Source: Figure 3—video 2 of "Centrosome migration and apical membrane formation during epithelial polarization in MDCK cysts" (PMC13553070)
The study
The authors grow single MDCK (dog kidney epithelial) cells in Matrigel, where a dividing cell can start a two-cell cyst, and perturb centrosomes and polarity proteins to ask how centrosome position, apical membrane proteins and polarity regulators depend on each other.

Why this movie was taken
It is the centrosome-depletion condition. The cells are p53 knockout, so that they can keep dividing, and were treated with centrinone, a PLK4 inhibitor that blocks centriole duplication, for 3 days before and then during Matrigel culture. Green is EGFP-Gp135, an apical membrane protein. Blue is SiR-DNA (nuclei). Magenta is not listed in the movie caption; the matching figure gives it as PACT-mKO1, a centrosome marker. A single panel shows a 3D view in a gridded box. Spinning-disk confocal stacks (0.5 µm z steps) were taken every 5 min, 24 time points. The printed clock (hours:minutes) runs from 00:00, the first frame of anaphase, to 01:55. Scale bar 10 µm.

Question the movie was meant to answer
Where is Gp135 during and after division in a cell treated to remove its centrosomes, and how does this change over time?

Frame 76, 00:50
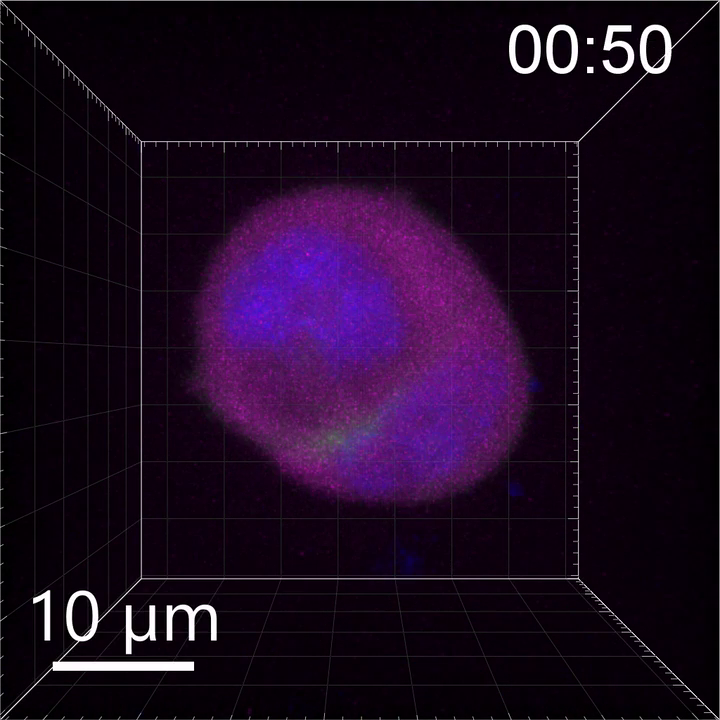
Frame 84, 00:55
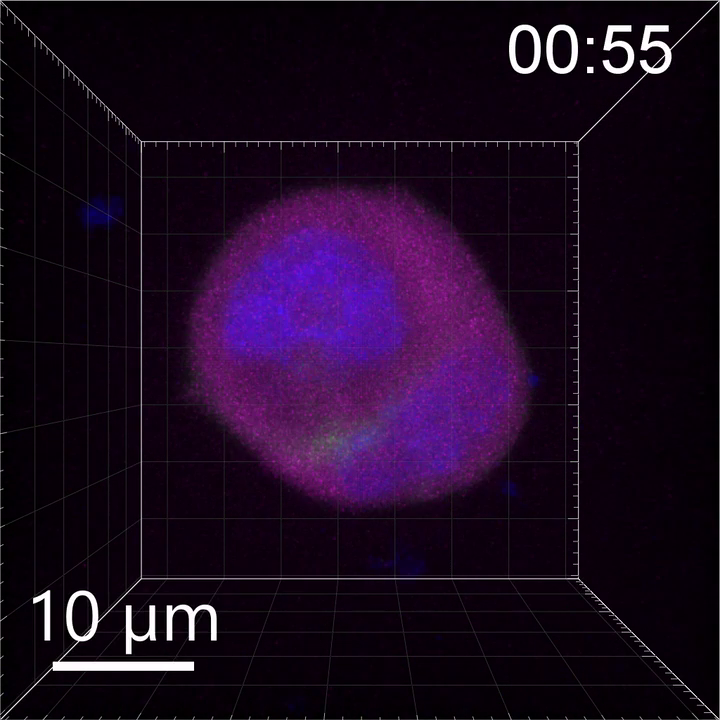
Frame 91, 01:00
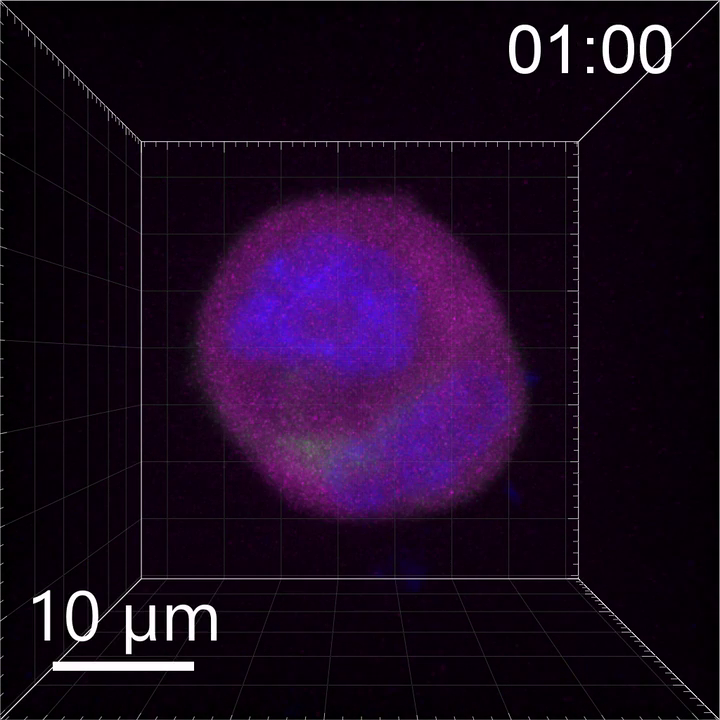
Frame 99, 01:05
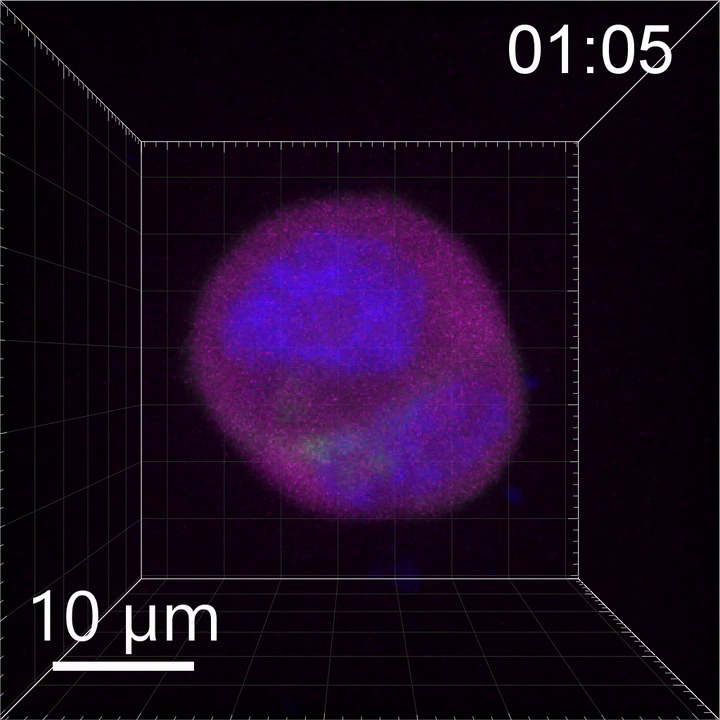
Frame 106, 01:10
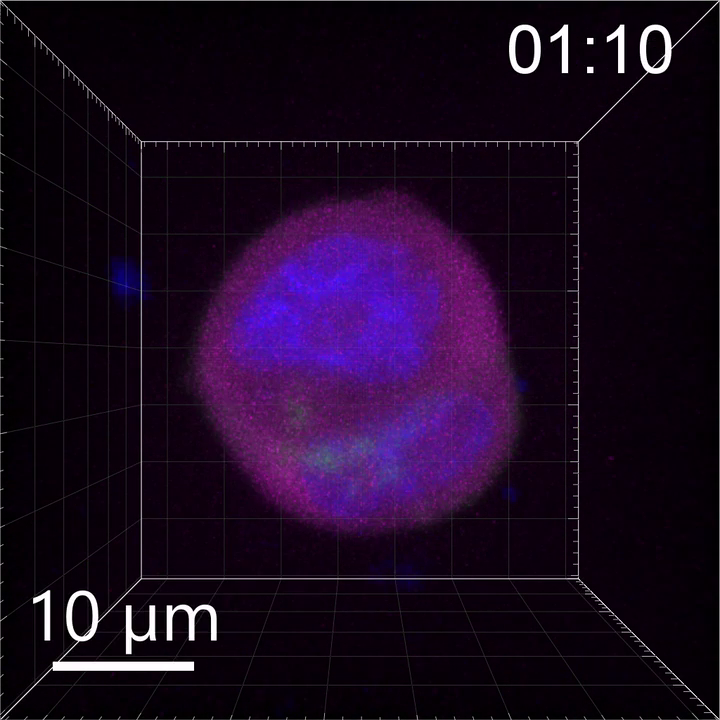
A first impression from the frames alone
The Gp135 patch stays nearly still in the matrix frame while the two nuclei pivot around it. Seen: from about 00:50 to 01:55 the line joining the nuclei turns by roughly 50° in one sense, and the smaller nucleus travels several micrometres. By eye, the patch wanders within only a few micrometres of one place. Small specks beside the smaller daughter keep roughly the same positions, so this is not simply stage or field rotation. The notes describe the patch becoming central. The simpler description may be that the cells rotated until the nuclear axis lined up with an almost stationary apical site. Inference: the patch could sit near the rotation axis by chance, or the apical site (perhaps with the midbody) could be an anchored pivot about which cell bodies and nuclei reorient. In the second case the nuclei align to the apical site rather than the reverse, and without a visible centrosome. Rotation of MDCK and other epithelial groups in culture is known; a fixed apical pivot is the new suggestion.

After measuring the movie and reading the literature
Apical patch not shown to be a pivot
In the one centrosome-depleted two-cell kidney cyst filmed, the two nuclei turned by about 53 degrees, but once drift was corrected the apical patch wandered more than the midpoint between the nuclei and moved inward, so it was not shown to be a fixed hinge.

Three tests that a fixed apical pivot needs could not be run: 3D tracking, a midbody or junction marker, and a count across many doublets. The movie gives one doublet, and no other movie shows centrinone. The test that could be run came out mostly against the pivot.

In this cell Gp135 gathers as a patch on the contact between the daughters. From 00:50 to 01:55 the line joining the nuclei turns 53° and the smaller nucleus's long axis turns about 45°. Each nucleus moves about 6 µm on the screen; the patch moves 2.2 µm net. So the patch does move less than the nuclei, as the first reader saw.

The reader took outside specks as fixed. They are not: all three drift downward by 1.2–3.3 µm. Corrected by any of them, the midpoint between the nuclei has a smaller RMS wander (0.65–1.02 µm) than the patch (1.23–1.68 µm). By net movement two specks favour the midpoint and one nearly ties.

Some measures go the other way. Without correction the patch has the smaller net movement and lies nearer the fitted rotation centre (2.8 µm) than the doublet centre does (4.3 µm). Only 4–5% of a rigidly turning doublet would have moved less than the patch. None of the specks is an ideal fiducial.

The patch also does not simply wait while the cells align. Its sideways distance from the nuclear axis goes from 4.7 to 6.0 and then to 0.2 µm. In the last 30 min its own displacement supplies 2.2–3.6 of 3.4–3.7 µm. Before 01:25 only 1.2–1.6 µm is gained, mainly from cell turning except in the speck-1 frame.

Of five other movies opened, two are comparable. Both doublets turn; neither shows a stationary off-centre patch. Only the wild-type one discriminates, since in the p53-knockout doublet the contact is already central.

The best account for this doublet is whole-doublet turning with inward movement or growth of the apical cluster (about 70%). Tilt in a projected view remains possible (about 20%). What drives the turning, whether the patch slides or grows inward, and whether centrosome loss matters are untested.

The paper passages I read do not discuss rotation, but no figure could be opened, so its panels are unchecked. The nearest paper I opened, PMC4822036, shows podocalyxin delivery to the first contact; an anchored pivot would be new, and it is not supported here.

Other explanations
(a) Anchored apical or midbody pivot: about 7%. For: the patch moves less than either nucleus; nearer the fitted centre than the doublet centre in raw coordinates; only 4–5% of a rigidly turning doublet would move less; a lag before 01:25. Against: the nuclear midpoint has lower RMS in 3 of 3 speck frames; the whole-interval fitted centre is 2.5–4.6 µm from the patch; the patch moves 3.1–3.5 µm during the last 26° of turning. No anchor is marked.

(b) Out-of-plane tilt in a single projected view as main cause: about 20%, and a likely contributor otherwise. For: the contact changes from a thin line to broad clumps overlying the lower nucleus. Against: projected area and nuclear separation (10.4–12.1 µm) change little after 00:50, and the nuclear pattern matches an in-plane turn of 52° (r 0.70). Cannot be excluded without stacks.

(c) Drift alone: about 3%. Drift is real (about 2 µm) but cannot turn the axis 53°.

(d) Patch definition or colour bleed: low. Peak, half-maximum, top-2% and top-5% patches agree within about 0.4 µm net. Green appears in blue over the lower nucleus late on and may bias its centroid slightly.

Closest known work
Nearest opened: PMC4822036 (passages). Same: first MDCK divisions in Matrigel, filmed every 5 min, with GFP-podocalyxin (Gp135) internalised and delivered to the first cell-cell contact. Differs: Rab35 and PODXL perturbation, centrosomes not depleted; no rotation passage returned. What would be left as new is an anchored pivot, and that is not supported here.
PMC13553070 (source, opened in parts): reports weaker middle-membrane Gp135 without centrosomes; no rotation or pivot passage found.
PMC11609601 (opened by search, only a reference list returned; abstract): polarity reorientation in two-cell MDCK cysts by endocytosis and delivery.
Abstracts only, not opened: PMC4976216 (midbody-dependent AMIS), PMC7062744 (cytokinetic bridges at the rosette centre in zebrafish), PMC4686989 (coherent rotation of confined epithelial cells, model).
Lead from memory, not found: a physics study of spontaneous MDCK doublet rotation; checks did not return it. So 'rotation is known' is background knowledge, not tested here.

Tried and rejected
- First segmentation: fixed thresholds failed before 01:15; replaced by per-frame thresholds checked by overlay.
- First speck search caught the cell edge and the drawn box line; replaced by local tracking checked by eye. Specks 1 and 2 lie near the cell and may be pushed; speck 3 is diffuse and crosses the box line. None is a clean fiducial, so all were tried.
- Polar correlation of Gp135: weak (r 0.58–0.73 over long intervals) because the cluster changes shape; the same method on nuclei recovered the known turn.
- Rotation-centre fit: favours the patch in box coordinates (5% of the doublet lies closer to the centre than the starting patch) and the doublet centre in the speck-2 frame (12%; 4.2 µm to the patch, 2.4 µm to the doublet centre). It varies with the time window, so it is not decisive alone.
- Other-movie centroids: rough masks, no speck correction.

